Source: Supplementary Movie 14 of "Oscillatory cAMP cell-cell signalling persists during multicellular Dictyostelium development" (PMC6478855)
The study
Starving Dictyostelium discoideum amoebae aggregate into mounds, which become migrating slugs with prestalk cells in front and prespore cells behind. The authors use an Epac1-based FRET sensor to measure cAMP inside living cells during these multicellular stages.

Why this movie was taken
In other slugs the sensor was driven by a general promoter (actin 15); here the ECFP version is under the prestalk-specific pstA promoter, in order to look at differentiated prestalk cells. The slug migrates on top of agar under oil. The single grey panel is a FRET ratio image (465/525 nm emission); a higher ratio means more cAMP, and brighter presumably means a higher ratio, though the grey scale is not explained. Areas without sensor give noisy background. One frame every 30 s for about 118 min, 10x magnification; no clock or scale bar in the frames. Slugs can move through the field, and strong light can make them stand up.

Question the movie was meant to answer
How does the cAMP signal in the prestalk cells of a slug behave over time, and where in the slug?

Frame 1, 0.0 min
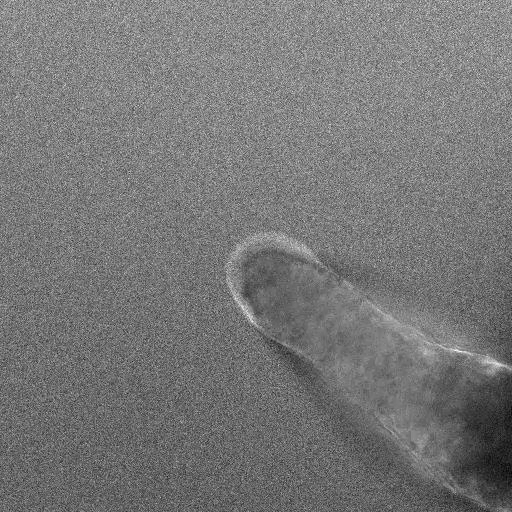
A Dictyostelium slug is a migrating collective of amoebae inside a slime sheath, and the tapered, rounded end here is probably its anterior, with the widening body running out of the field behind it. Prestalk cells normally fill the front and prespore cells most of the rest. In starving amoebae, extracellular cAMP binds receptors and activates adenylyl cyclase; cells make and secrete more cAMP, relaying the signal, while phosphodiesterases clear it and receptors adapt, so cAMP can travel as waves that guide movement. Whether slug cells still signal this way is less settled. Here Epac1, driven by the pstA promoter, reports cAMP inside the prestalk cells themselves, so the movie can test whether their cAMP pulses, travels or stays steady.

At this moment the slug is intact and extended. The ratio is slightly lower in the extreme tip, higher and mottled through the region behind it, and falls sharply farther back. That rear drop could mean less cAMP, but it probably also marks where pstA-driven sensor gives way to prespore cells with little of it. The bright rim around the tip is more likely an edge artefact than high cAMP. One frame shows no wave; pulsing and steady signalling both remain possible.

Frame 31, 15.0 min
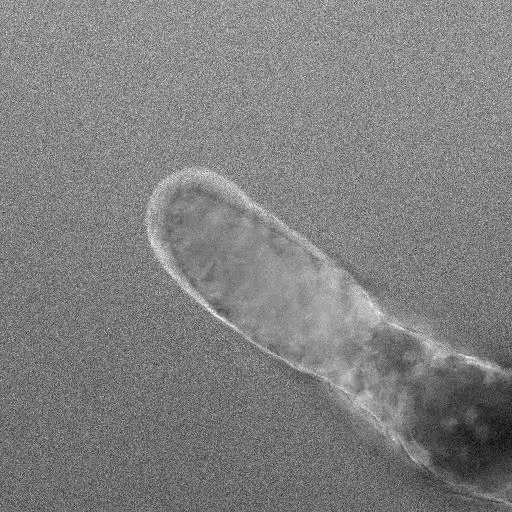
The slug migrates tip first, confirming that the tapered end is its anterior. The tip advances by nearly a body width, faster after about 5 min. In slugs generally, cells pull forward against the sheath and their neighbours, and the tip steers them.

The low-ratio boundary travels forward with the body, with a dark lobe intruding into the rear of the brighter zone. This strengthens the view that it divides cell populations, probably sensor-rich prestalk from sensor-poor prespore, rather than being a passing cAMP wave. The isolated bright spots now visible behind it could be scattered pstA-expressing cells.

Within the prestalk zone, cAMP probably pulses. The ratio falls across the zone from about 2 min, reaching its low at about 4 min near the tip and 5.5 min toward the rear. It then climbs to a peak at about 13 to 13.5 min, and a second, steep fall starts at the tip at about 14 min and is under way at 15 min. Each fall sweeps backward through cells that are themselves moving forward, and neither the rim nor the tissue behind dims with it. A cAMP pulse relayed from the tip fits this better than a change in focus. A slow overall rise lies beneath the pulses, and drift of the sensor or of the slug's height could contribute to that.

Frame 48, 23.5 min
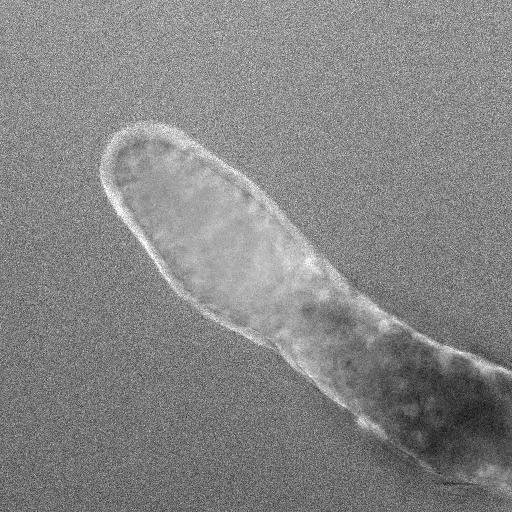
The prestalk cells go through another round of recovery and fall, so their cAMP probably keeps pulsing. The fall under way at 15 min bottoms out almost at once near the tip and at about 16 min farther back. The ratio then climbs to a higher peak at about 19.5 to 20 min. A new fall starts near the tip at about 20.5 min and reaches the middle of the zone at about 21 to 21.5 min, but barely marks the rear, which goes on rising. By 23.5 min the front has recovered beyond its previous peak. The repeated tip-to-rear order fits a relayed wave that weakens as it spreads. The dark lobe also brightens somewhat over the whole interval, so depth or a slow sensor drift may add to the underlying rise.

The slug keeps crawling at a fairly steady pace, about half a body width over the interval. The lobe advances almost as far as the tip, as a cell-type boundary should, but its edge becomes more patchy, perhaps because sensor-expressing cells mingle with others there. The prestalk zone widens slightly ahead of a shallow waist, perhaps as cells bunch up behind the tip.

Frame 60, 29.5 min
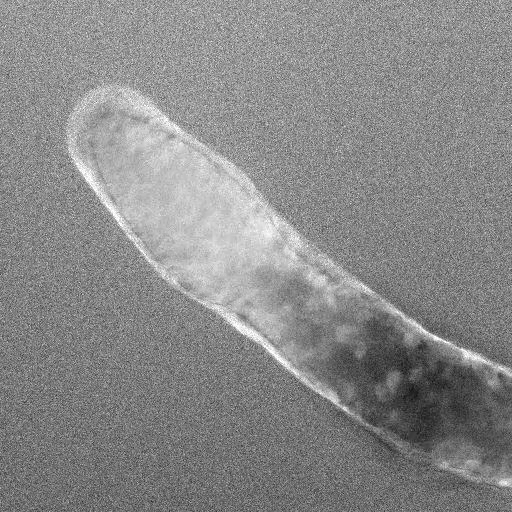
The prestalk cells climb through the rising part of a pulse: their ratio increases broadly across the zone and peaks at about 29.5 min, probably reflecting more cAMP. The level stays highest toward the rear of the zone and lowest at the extreme tip. No fall crosses the zone in this interval, which makes it a longer, slower climb than the one before. The tissue behind brightens only slightly. This argues against a shared focus change of equal size, but leaves room for a slow drift of the sensor signal. The broader halo around the tip could still mean that the tip is lifting.

The slug advances a little under half a body width, and the waist behind the prestalk zone smooths out. Several cell-sized bright spots in the sensor-poor rear become clearer and move forward together, at nearly the tip's pace, without flashing on and off. They are therefore probably individual cells or small clumps carrying sensor. Anterior-like cells are known to express prestalk markers among prespore cells, but very few of them use the promoter region active in pstA cells (PMC2845816), so that identity is uncertain. They travel with the tissue; there is no clear sign yet of them sorting into the prestalk zone.

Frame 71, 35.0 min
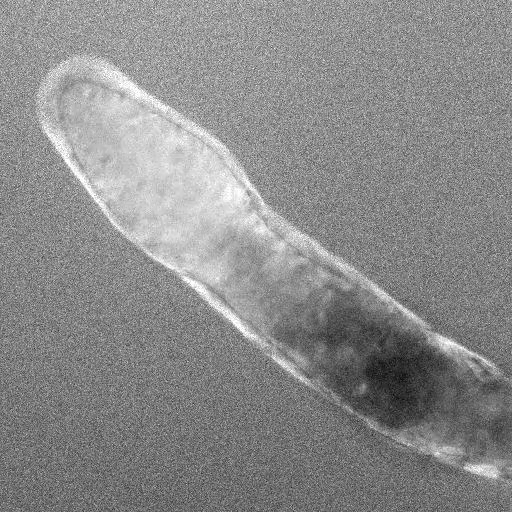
The prestalk cells drop their ratio, and probably their cAMP, and then rebuild it. From about 30 min a fall starts at the tip and spreads backward, reaching its low at about 31 min near the tip and 32.5 min in mid-zone, and leaving only a shallow dip at the rear. The ratio recovers after about 33 min and by 35 min exceeds its earlier peak. The same order as in the earlier falls supports a pulse relayed from the tip. The tissue behind keeps brightening while the zone falls, so a general loss of light or focus is unlikely. The slug meanwhile advances about a third of a body width.

A neck deepens at the rear of the prestalk zone, more on one flank, and moves forward with the tissue. Cells may be bunching ahead of it, or forward pull may be briefly outpacing the cells behind.

Behind the neck, the intermediate region becomes paler and smoother, leaving a compact dark patch with greyer tissue also behind it. The rear is therefore not a uniform sensor-free background; mixing of sensor-bearing cells could contribute, as could a change in depth. Most bright spots there move forward with the slug while fading, more likely leaving focus than losing cAMP, and sorting into the prestalk zone remains unproven.

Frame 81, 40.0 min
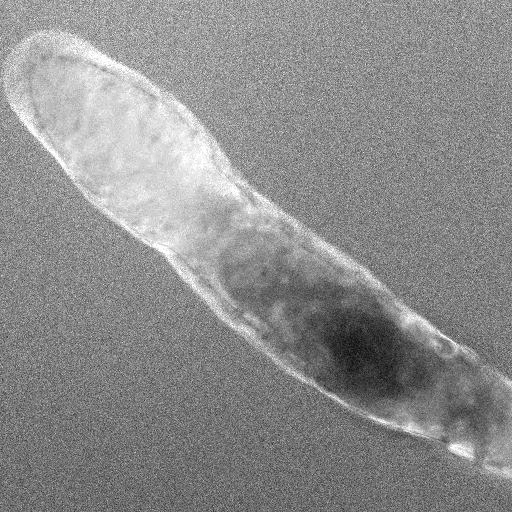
The prestalk cells pulse again: their ratio peaks at about 36 min, then falls, starting at the tip. By 36.5 min the front is already dimmer while the rear half is still bright, and by 37 min the dark area has moved into mid-zone. It reaches its low at about 37 to 37.5 min, while the rear of the zone mainly pauses at about 38 to 39 min. The front has recovered by 40 min. This is the clearest tip-to-rear sweep so far and probably shows cAMP relayed backward with decreasing strength. The rear of the zone remains brightest and the extreme tip a little lower.

The slug crawls another third of a body width. The neck and dark patch keep pace with the tip, as expected of a travelling cell-type boundary rather than a cAMP wave. From about 37.5 min the darker tissue just behind the neck regains a clearer, rounded front. This partly reverses the paling seen earlier, so that paling was not lasting mixing of sensor-bearing cells; a change in depth or the tissue rolling is likelier.

One bright cell or clump near the dark patch strengthens the focus explanation: it rides forward as a compact spot, swells into a faint ring by 38.5 min, then disappears. Such spreading suggests it left the focal plane, probably as cells shifted in depth or the slug tilted, so its fading need not mean falling cAMP.

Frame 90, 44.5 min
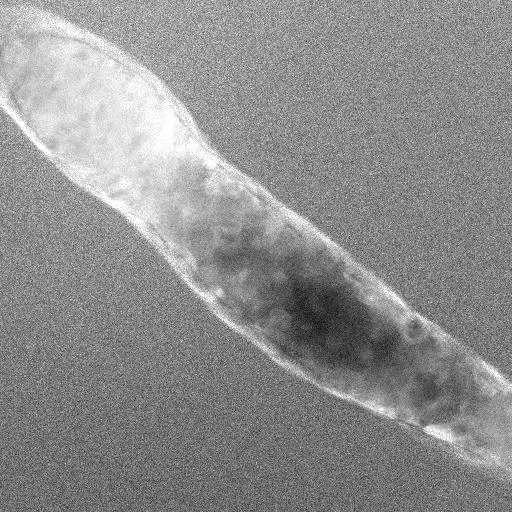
The prestalk cells show at most a weak pulse, so their cAMP swings have become small or hard to see. Near the tip the rise stops at about 40.5 min, dips slightly and then stays almost flat until about 44 min. The rear of the zone, beside the neck, goes on brightening until about 43 min and only then levels off. This repeats the tip-first order, but the change is far smaller than the earlier falls. The very tip is now leaving the field, so its signal can no longer be followed fully.

The slug crawls roughly another third of a body width. The shoulder ahead of the neck bulges more sharply on one flank, and this shape travels with the tissue. That suits cells packing up behind the tip, although bending or rolling could look the same.

Behind the neck, the rounded front of darker tissue breaks into pale and dark patches, while the compact dark core loosens and extends forward. A small ring-shaped structure at the flank advances somewhat less than this core, so inner cells may be moving past slower cells near the sheath. The patchiness could reflect mixing of sensor-bearing cells or changing depth; no individual cell can be followed into the prestalk zone.

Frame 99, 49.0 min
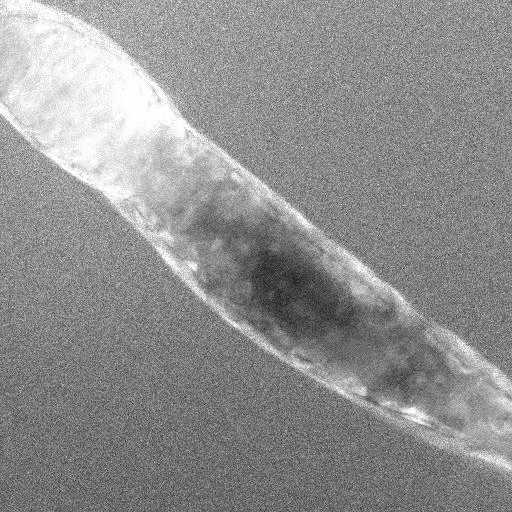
The prestalk cells raise their ratio again, probably because their cAMP climbs further. Most of the zone brightens in a step between about 45 and 46.5 min and then rises more slowly, while its rear keeps brightening; the tissue nearest the departing tip stays somewhat lower. No clear fall crosses the zone. The dark core behind does not brighten with it, which argues against an overall intensity change, although local depth could still contribute. The rear of the zone is now close to the top of the grey scale, so a further rise or a small pulse there could be hidden.

The slug crawls about another third of a body width, and its shoulder flattens as the neck becomes shallower, so the bulging was temporary. The dark core again advances farther than the ring-shaped structure at the flank, which blurs into a smear. This modestly supports faster flow of inner cells past those near the sheath, although the ring's loss of focus makes its position less certain. Small bright cells beside the core travel forward without visibly entering the prestalk zone.

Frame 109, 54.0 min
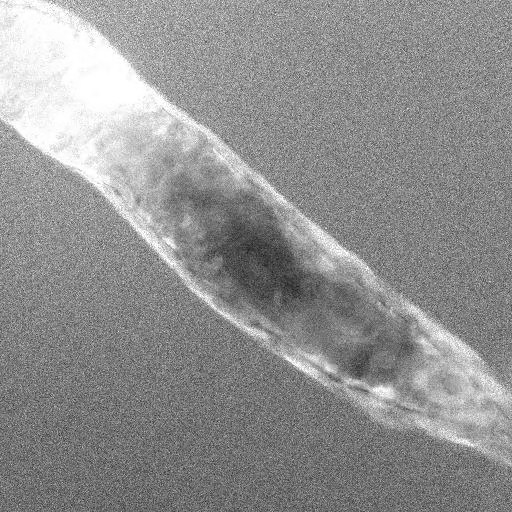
The prestalk cells' ratio keeps rising, probably meaning that their cAMP climbs further, now throughout the visible zone. Tissue nearest the departing tip, still lower at 49 min, catches up gradually, most clearly after about 51.5 min, with no travelling band or intervening dip. Much of the zone is now at the top of the grey scale, so a flattening there cannot be read as a true plateau, and small pulses would be hidden.

The slug crawls about another third of a body width, and the boundary with the sensor-poor tissue moves with it. The dark core and a bright patch on one flank advance similarly, while a bright cell clump on the other flank lags. This weakens my simple picture of inner cells passing all those near the sheath; one-sided drag, bending or rolling fits as well.

Paler, mottled tissue follows behind the core. It may include sensor-expressing anterior-like or rear-guard cells, known from other work, or the slug may simply be thinner there.

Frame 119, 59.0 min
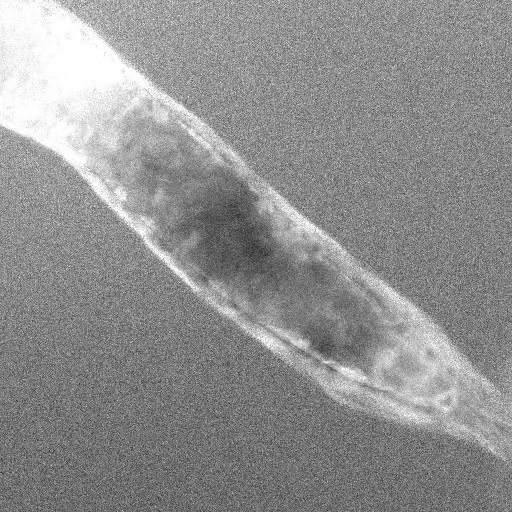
The slug crawls on by about a quarter of a body width, but its prestalk cells can no longer be read reliably: the tip has left the field and much of the remaining zone is at the top of the grey scale. No fall crosses what is visible, yet a pulse as small as the last ones could be hidden, so this does not show steady cAMP.

The sensor-poor tissue moves as a nearly coherent body. Its dark core, the bright flank clump and structures near the rear all advance by similar amounts, with the clump only slightly behind. The lag seen at 54 min was therefore largely temporary, and these frames give little support for sustained sliding of inner cells past outer ones.

The slug's tapering rear now comes further into view. It carries a pale ring, joined by a second loop from about 57.5 min as more rear tissue arrives. Each loop is much larger than the nearby cell-sized spots, so probably consists of cell groups, perhaps anterior-like or rear-guard cells around sensor-poor neighbours. They move forward without flashing, so arrangement, sensor level or depth explains them better than a local cAMP pulse.

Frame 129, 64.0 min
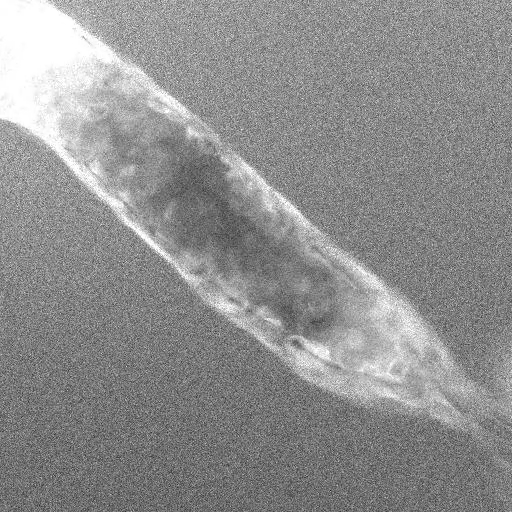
The slug keeps hauling its whole cell mass forward by about a third of a body width, while its rear narrows into a thin, streaked trail. This trail is probably collapsed slime sheath, which migrating slugs are known to leave behind, perhaps with a few stragglers.

Only the rear of the prestalk zone is still in view, and it is almost entirely at the top of the grey scale. Its cAMP may still be high, but neither steady nor pulsing signalling can be told from it.

In the sensor-poor tissue, the dark core loosens and merges with the darker tissue behind it, while the pale rear loops lose their open centres and become diffuse patches. This happens gradually as they move forward, so cell rearrangement or changing depth explains it better than a cAMP pulse. A small bright ring near the tail advances somewhat farther than the bright clump on the flank. The rearmost cells may be closing up on those ahead, with the flank clump perhaps slowed by the sheath.

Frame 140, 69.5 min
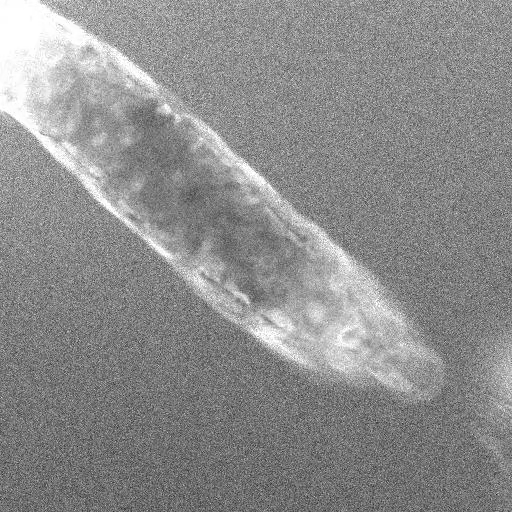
The slug's rear cells draw away from the trail and pull themselves into a blunt, rounded end. The thin taper shortens until, by about 67 min, a clear gap separates it from the streaks behind, which stay almost in place as the slug leaves. This supports collapsed sheath, perhaps with a few stragglers, for the outer trail, but the taper nearest the body was probably cells that were still cohesive enough to be drawn in.

The bright ring near the tail moves roughly a third of a body width, the flank clump somewhat less, and cells farther forward only about a quarter. The rear is therefore catching up and the body shortening, as suspected at 64 min; slight undulations along one flank fit that compression. The ring collapses into a patch and reopens as a hook, so cell rearrangement or depth is likelier than a cAMP pulse.

The prestalk zone has almost left view and remains saturated, so it adds little about cAMP dynamics.

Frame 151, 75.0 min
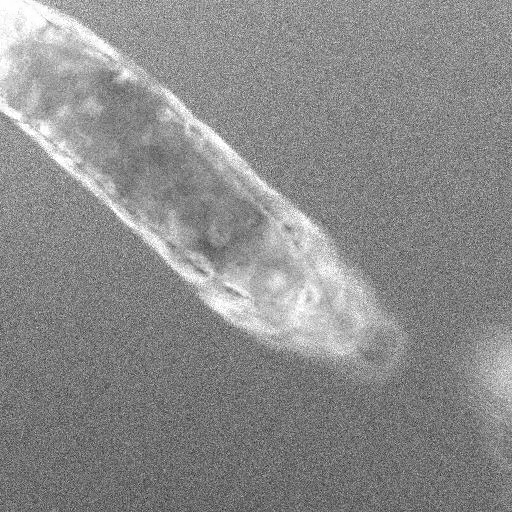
The slug now moves as a nearly coherent body. The bright ring near the tail, the flank clump and the cells farther forward each advance a little under half a body width, and the rear end only slightly less. The shortening seen at 69.5 min has therefore largely stopped, so it was probably a brief retraction of the tail rather than steady compression.

At the rear, the last bright streak is drawn in, leaving a dim, rounded cap with a darker centre. These cells may carry little sensor, or the end may be lifting out of focus. Between cap and dark core, the paler tissue keeps its place and its edge against the core sharpens. This favours a distinct rear population with some sensor, perhaps rear-guard cells, over mere thinning, and shows no pulse. Slits along one flank open into lens shapes, perhaps sheath folds or cells pulling apart.

Only the rear margin of the prestalk zone remains in view, so its cAMP can no longer be judged.

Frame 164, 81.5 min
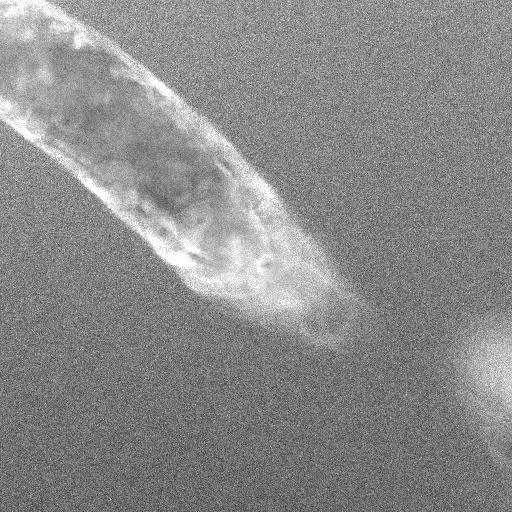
The slug still crawls as one coherent body: the bright flank clump, the lens-shaped slits and the small structures near the tail all advance by a little under half a body width. The rear cap keeps up but grows dimmer and less distinct, and the blunt end becomes more conical again. The last cells are probably thinning out or tilting out of focus, so their dimming need not mean less cAMP.

The paler rear population stays behind the dark core, supporting a stable arrangement of cell types. Within it, the small ring loses its shape, an arc forms around a bright centre by about 79.5 min, and this breaks into patches with a small ring again. No brightness spreads outward, so cells rearranging or shifting in depth explains it better than a cAMP wave.

The prestalk zone has now essentially left view. Behind the slug, a blurred bright mass edges slowly into the field; it may be another slug with a raised tip, or cells on the trail, but it is too defocused to read its cAMP.

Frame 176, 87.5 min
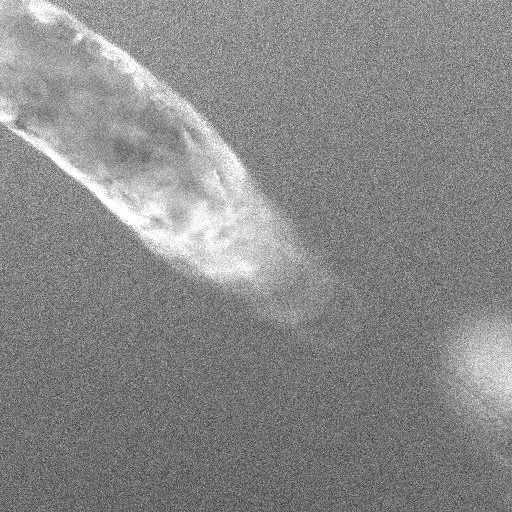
The slug keeps pulling its cells forward as one body. The slits on both flanks and the bright margin of the rear population all advance by a little over a third of a body width, and the dim cap follows at a similar or slightly slower pace. From about 84.5 to 85.5 min a faint outline is visible behind the cap and barely moves as the cells leave it. It is probably emptied slime sheath, which supports the earlier reading of the trail.

The rear population brightens gradually, and its separate patches join into a broader zone. A local rise in cAMP is possible, but the dark core brightens at least as much over the same minutes, so the change is not special to these cells. Slow sensor drift, sensor-bearing cells coming into view or a change in depth fits at least as well. The cap stays dim and no front passes through the tissue, so there is still no sign of a travelling wave. A cell-sized ring just behind the core appears at 82.5 to 83.5 min and then dissolves, again suggesting cells rearranging or leaving focus.

The blurred mass behind creeps the same way, more slowly, so a second slug becomes more likely.

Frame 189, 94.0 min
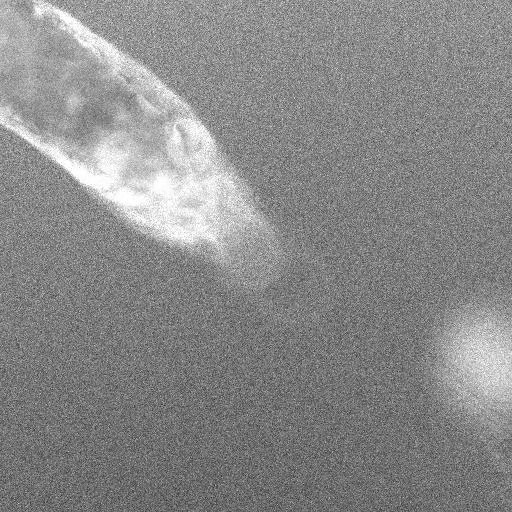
The rear population, now probably richer in visible sensor-bearing cells, brightens further while the slug carries it forward by a little over a third of a body width. From about 89.5 to 91 min, bright patches appear along its front edge and pale spots break up the adjoining dark core, which also keeps brightening. The change is patchy and no front runs through the tissue. Cells mingling across the boundary, or layers shifting into focus, therefore explain it at least as well as rising cAMP. Parts of this zone are now saturated.

One flank slit opens into a pocket with a bright rim, perhaps as cells rearrange around a gap.

The dim cap keeps pace. The faint outline behind it covers most of the same distance, but unevenly: it hardly moves at first, shifts forward between about 88.5 and 92.5 min, then slows again. If it is sheath, it may be dragged in steps, or one outline may be giving way to the next. The blurred mass advances about a quarter as far, consistent with a second slug, but remains too defocused to read its cAMP.

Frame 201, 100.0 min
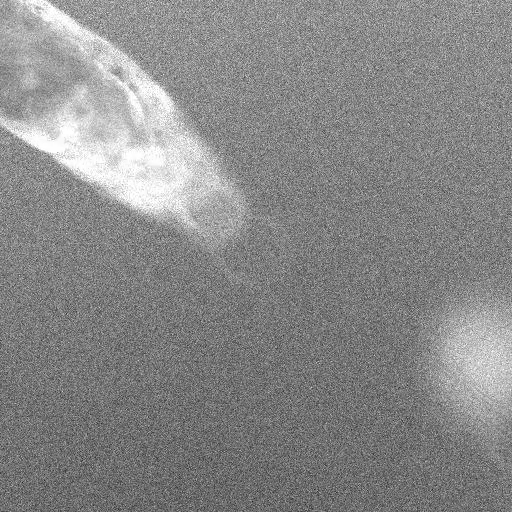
The slug keeps hauling its cells forward as one body, by a little over a third of a body width, while the cells at its rear rearrange. The flank pocket, wide at 94 min, narrows from about 96 min into a long slit beside a bright arc, and small dark gaps open ahead of it by 98 to 100 min. This suggests cells being stretched or sheared along the flank, though rolling could look similar. In the rear population, separate bright patches blend, and a pale streak reaches into the dark core from about 97 min. Mingling cells or changing depth still explain this better than cAMP relay, because nothing propagates; saturation could hide small pulses.

The outline behind the cap again moves unevenly. It advances mainly up to about 96.5 min, when it nearly meets the cap, then lingers almost in place as the cap draws away from it. Sheath that is stretched, dragged and let go in steps fits this, as would one outline replacing another.

The blurred mass nearly stops and grows more diffuse, as a second slug raising its tip might.

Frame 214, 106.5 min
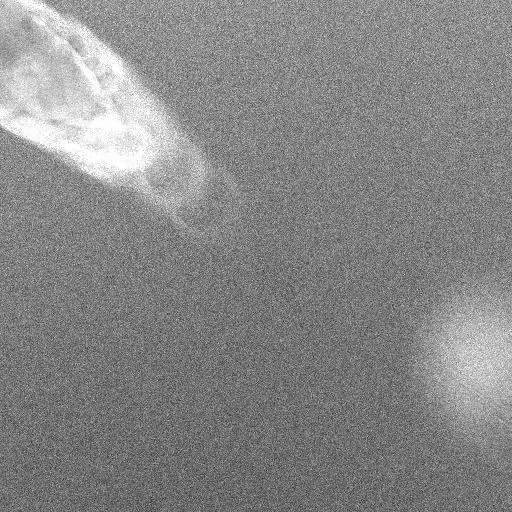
The slug hauls its rear forward by about 40% of a body width, and the cells there settle into sharper compartments. The bright arc along the flank straightens into a streak beside a row of small dark gaps, and from about 104.5 min a grey, rounded region stands out between bright margins. Cells are probably being drawn out along the migration axis, though rolling could also bring such an edge into view. The grey region may be sensor-poor tissue with some sensor-bearing cells mixed in. Its brightness changes patchily, with no travelling front, so nothing here indicates a cAMP wave, although saturated parts could hide one.

The dim cap regains a darker centre and paler rim, as at 75 min. The outline behind it keeps full pace, so my reading of it as emptied sheath now looks doubtful: shed sheath should stay put, and a dim, out-of-focus part of the tail fits as well as dragged sheath. The second, blurred mass hardly advances and stays too defocused to read.

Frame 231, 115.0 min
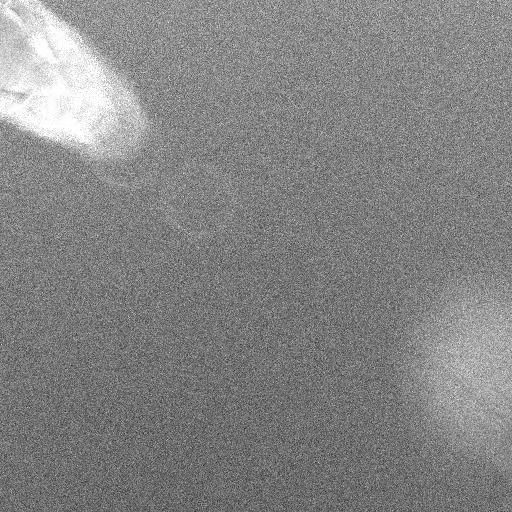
The slug pulls its last cells forward and leaves an empty outline behind, probably slime sheath. The tail end advances steadily by about half a body width, but the outline hardly moves and closes into a faint ring as a gap opens. A second, fainter arc lies between the ring and the tail by 115 min. My doubt at 106.5 min therefore looks wrong: the outline behaves like shed sheath. Its earlier advance may have been successive outlines mistaken for one, if the tail releases sheath in steps.

The cap loses its dark centre and brightens gradually, so its border with the bright rear population softens. Rear cells packing together or a change in depth could do this; rising cAMP is possible, but no front travels through the tissue and much of it is saturated.

The second blurred mass stops advancing, spreads and dims. That suits a slug tip rising out of focus, but does not prove it, and its cAMP cannot be read.

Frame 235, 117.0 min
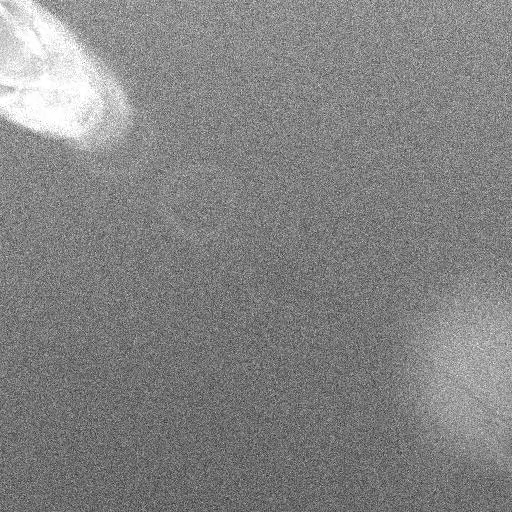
The slug keeps drawing its tail forward at about its earlier pace, and the two outlines behind it now behave differently. The outer ring stays put as the gap widens, as shed sheath should, while the fainter inner arc travels with the tail. This supports my suggestion that successive outlines were mistaken for one: the arc may be sheath still attached to the slug, the ring a piece already released. The arc is close to the noise, though, and could instead be a dim, out-of-focus edge of the tail.

The border between the bright rear population and the cap sharpens again, with a greyer crescent and paler rim in the cap. The softening seen at 115 min was therefore at least partly temporary, favouring shifting cells or depth over a lasting cAMP rise.

No wave crosses the rear, but saturation could hide small pulses. The prestalk zone is out of view, so the evidence for its pulses still rests on about the first 40 min. The second mass is essentially unchanged.

